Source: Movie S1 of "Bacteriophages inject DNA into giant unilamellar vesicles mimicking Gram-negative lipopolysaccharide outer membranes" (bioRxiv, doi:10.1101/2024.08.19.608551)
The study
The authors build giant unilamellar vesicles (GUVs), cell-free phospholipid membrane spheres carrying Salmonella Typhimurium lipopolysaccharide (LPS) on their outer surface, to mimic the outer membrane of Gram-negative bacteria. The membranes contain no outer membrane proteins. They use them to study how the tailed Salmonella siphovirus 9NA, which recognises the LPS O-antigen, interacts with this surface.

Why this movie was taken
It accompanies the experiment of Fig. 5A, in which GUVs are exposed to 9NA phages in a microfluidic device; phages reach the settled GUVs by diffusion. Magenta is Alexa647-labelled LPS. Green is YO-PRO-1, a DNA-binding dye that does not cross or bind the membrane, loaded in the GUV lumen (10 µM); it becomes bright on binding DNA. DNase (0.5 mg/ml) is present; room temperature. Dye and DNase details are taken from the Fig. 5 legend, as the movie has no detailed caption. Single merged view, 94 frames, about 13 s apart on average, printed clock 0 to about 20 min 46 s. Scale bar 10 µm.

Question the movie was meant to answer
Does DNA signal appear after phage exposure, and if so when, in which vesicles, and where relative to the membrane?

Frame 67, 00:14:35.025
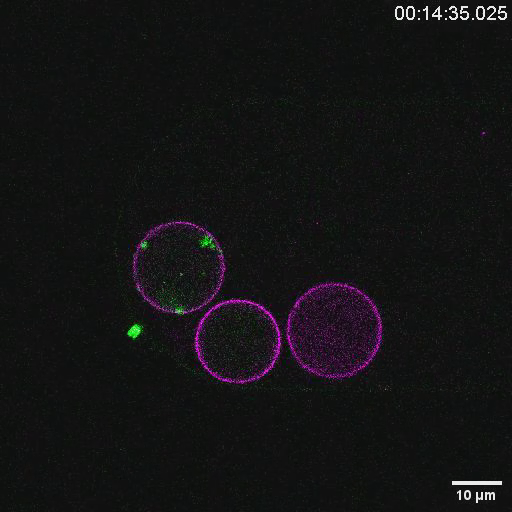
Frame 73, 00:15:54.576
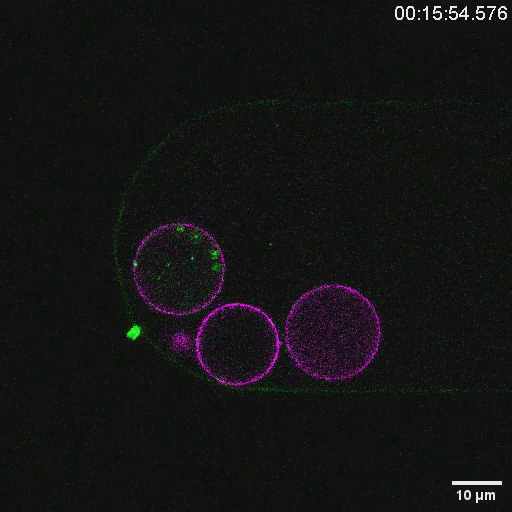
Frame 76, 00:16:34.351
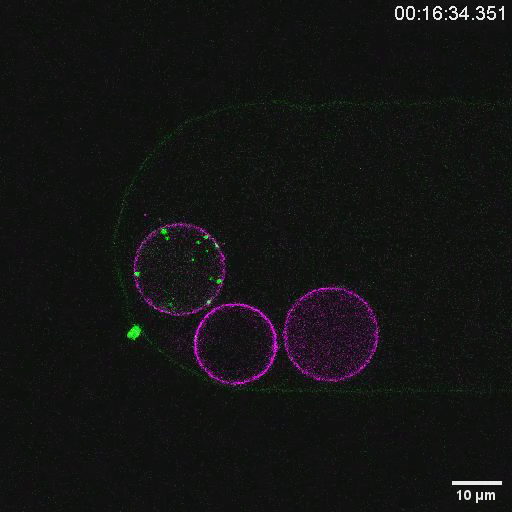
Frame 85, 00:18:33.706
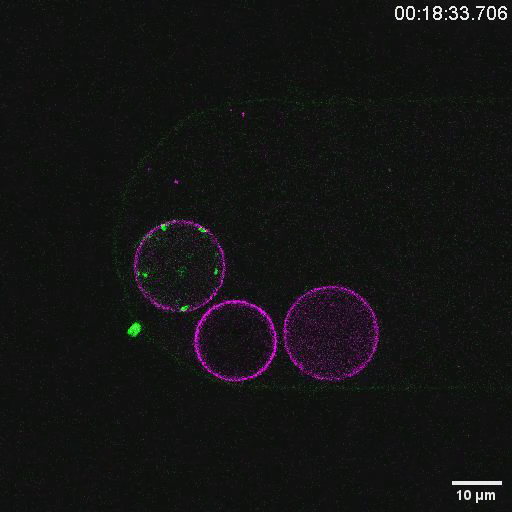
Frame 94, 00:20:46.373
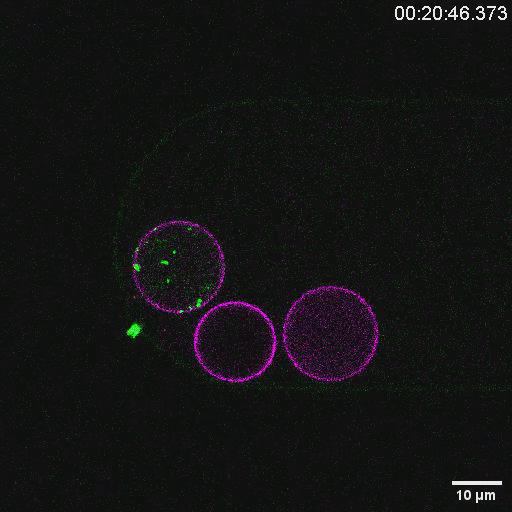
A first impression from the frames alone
DNA state seems to shift: early arrivals loosen near the rim, late ones include bright compact bodies several micrometres inside. Frames: the early DNA at 4:51-5:18 and 5:18-5:44 loosens into patches within tens of seconds. From about 15:54 several compact bodies lie deep at once, and those at 18:46, 19:13, 19:53 and 20:46 are among the brightest signals. Known: a free phage genome should be a loose micrometre-scale coil. Inference: late DNA may be condensed, bundled from several genomes, or bound to ejected phage proteins. A condensing factor might build up with entry.

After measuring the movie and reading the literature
Viral DNA found deeper, condensation not shown
In one artificial membrane sphere, 52 of 191 late viral DNA spots lie at least 2.5 micrometres inside compared with 20 of 152 earlier ones, but spot size shows no significant change, so the movie does not show the DNA condensing.

Not testable here, and needed for any claim about DNA state: a purified 9NA genome standard, labelled capsids, volumetric imaging and a second vesicle.

A phage genome that enters a vesicle should relax into a soft coil. The first reader saw early DNA loosen near the membrane and late DNA sit deep as bright compact bodies, and proposed a change of DNA state.

The position part is seen. In the one usable vesicle, spots at least 2.5 um inside rise from 20 of 152 detections before frame 73 to 52 of 191 afterwards. They occur in 16 of 51 early frames and 22 of 22 late ones, and the rise survives a block test (p=0.021). The bright deep bodies of frames 86, 88, 91 and 94 are there, at 3.9-5.9 um. Early loosening is visible twice.

The state change is not supported. Width shows no significant trend at the rim, just inside it, or deep (p above 0.38). Loose patches are about a quarter of detections until frame 83 and 18% at the end, so loose and compact DNA coexist. The brightest deep body is about as bright as a rim spot in frame 26.

Some results lean the other way. The ten brightest deep detections are all late, leaving no early counterpart to compare, and their width falls with time (p=0.056). Deep spots under 1 um go from 4 of 20 to 24 of 52 (p=0.059). Bright compact deep bodies are enriched if one cuts at frame 84 (p=0.009), but not at the reader's frame 73. Dim loose spots are under-detected. Bundling of a few bodies is therefore not excluded.

By polymer estimate, a free 52,869 bp coil should image at about 1 um; the deep median is about 1.05 um. The 'compact' bodies are compatible with single relaxed genomes.

Depth remains interesting. The paper says all DNA is tethered, reaching about 3 um, and Figs 4 and 5 show mostly rim spots. T5 DNA in GUVs stayed attached for at least 2 h. Here 45 of 191 late detections exceed 3 um if the slice is equatorial, and 32 if it is 6 um off; at 8 um off none exceeds 4 um. The fitted radius also rises by 0.08 um, so focus is not perfectly fixed. Release of genomes is a reasonable inference, not an observation: no body was followed from rim to lumen, and DNase cutting is possible. The claim covers this vesicle only.

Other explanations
1. Late condensation by an accumulating factor: about 7%. For: the post-hoc late lean to small bright deep spots. Against: no overall width trend, loose patches persist in late frames, no added condenser in the recipe (sucrose, glucose, Tris, 4-10 mM Mg). An ejected protein was not tested.
2. Bundles of several genomes for the frame 86-94 bodies: about 15-20%. For: twinned shapes, high intensity. Against: frame 26 rim spot as bright; no single-genome standard, so not excluded.
3. More bodies make extremes more frequent: likely contributor; detections rise with rho=0.87.
4. Slice well off the equator making membrane DNA look deep: about 10-15%. The radius growth (8.86 to 8.94 um) allows a shift of roughly 1.2 um toward the equator (my geometry), too small alone to create 4-8 um depths. Detections truly >3 um from the membrane: 15 early and 45 late if equatorial, 10 and 32 if 6 um off, 3 and 26 if 8 um off; >4 um: 10 and 32, 2 and 16, 0 and 0. Absolute plane height is unknown.
5. DNase leaking in and cutting tethers: about 10%, not testable. Lower vesicle lumen green falls between frames 67 and 73; the upper one's does not.
6. Internal lipid debris with DNA: below 10%; deep bodies show no clear magenta.
Percentages overlap.

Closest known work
Nearest, opened: PMC3871697 (passages), phage T5 ejecting DNA into FhuA-GUVs with YO-PRO. Same: lumen DNA after phage addition, fluctuating over about 2 um, almost entirely ejected. Differs: T5 DNA stayed attached for at least 2 h; here detections appear 4-8 um from the rim within 21 min. Left as new: the depth distribution in one LPS vesicle, which suggests but does not show release.
Opened in part: PMC12886913, phage 812 neck anchors the genome end, then releases it at the end of ejection; not in vesicles.
Abstract only: PMC4153490 (9NA genome), PMC10287942 (lambda DNA after ejection), PMC6024685 (HK620 LPS-triggered ejection).
Searches for condensation of ejected DNA in liposomes found no direct match. Spermine-condensed T5 DNA in proteoliposomes is recalled from memory, unchecked.

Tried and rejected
Width against time at each depth: no significant trend. Width of bright spots only, to avoid missed loose spots: 90 spots, rho=-0.16, p=0.13; the deep subset has 0 early bodies, so the key early-late comparison cannot be made. Bright compact deep share: not significant at the reader's frame 73, significant only at post-hoc frame 84. Focus: rim width roughly stable, radius rises 0.08 um, so a small shift is possible. Linking deep bodies at 13 s: not possible. Magenta in deep bodies: no more than colour bleed. Splices: none. Not possible here: purified DNA control, labelled capsids, volumetric imaging, second vesicle. Compressed merged 8-bit video; 0.39 of rim spots in frames 84-94 touch saturation, so intensities are rough.

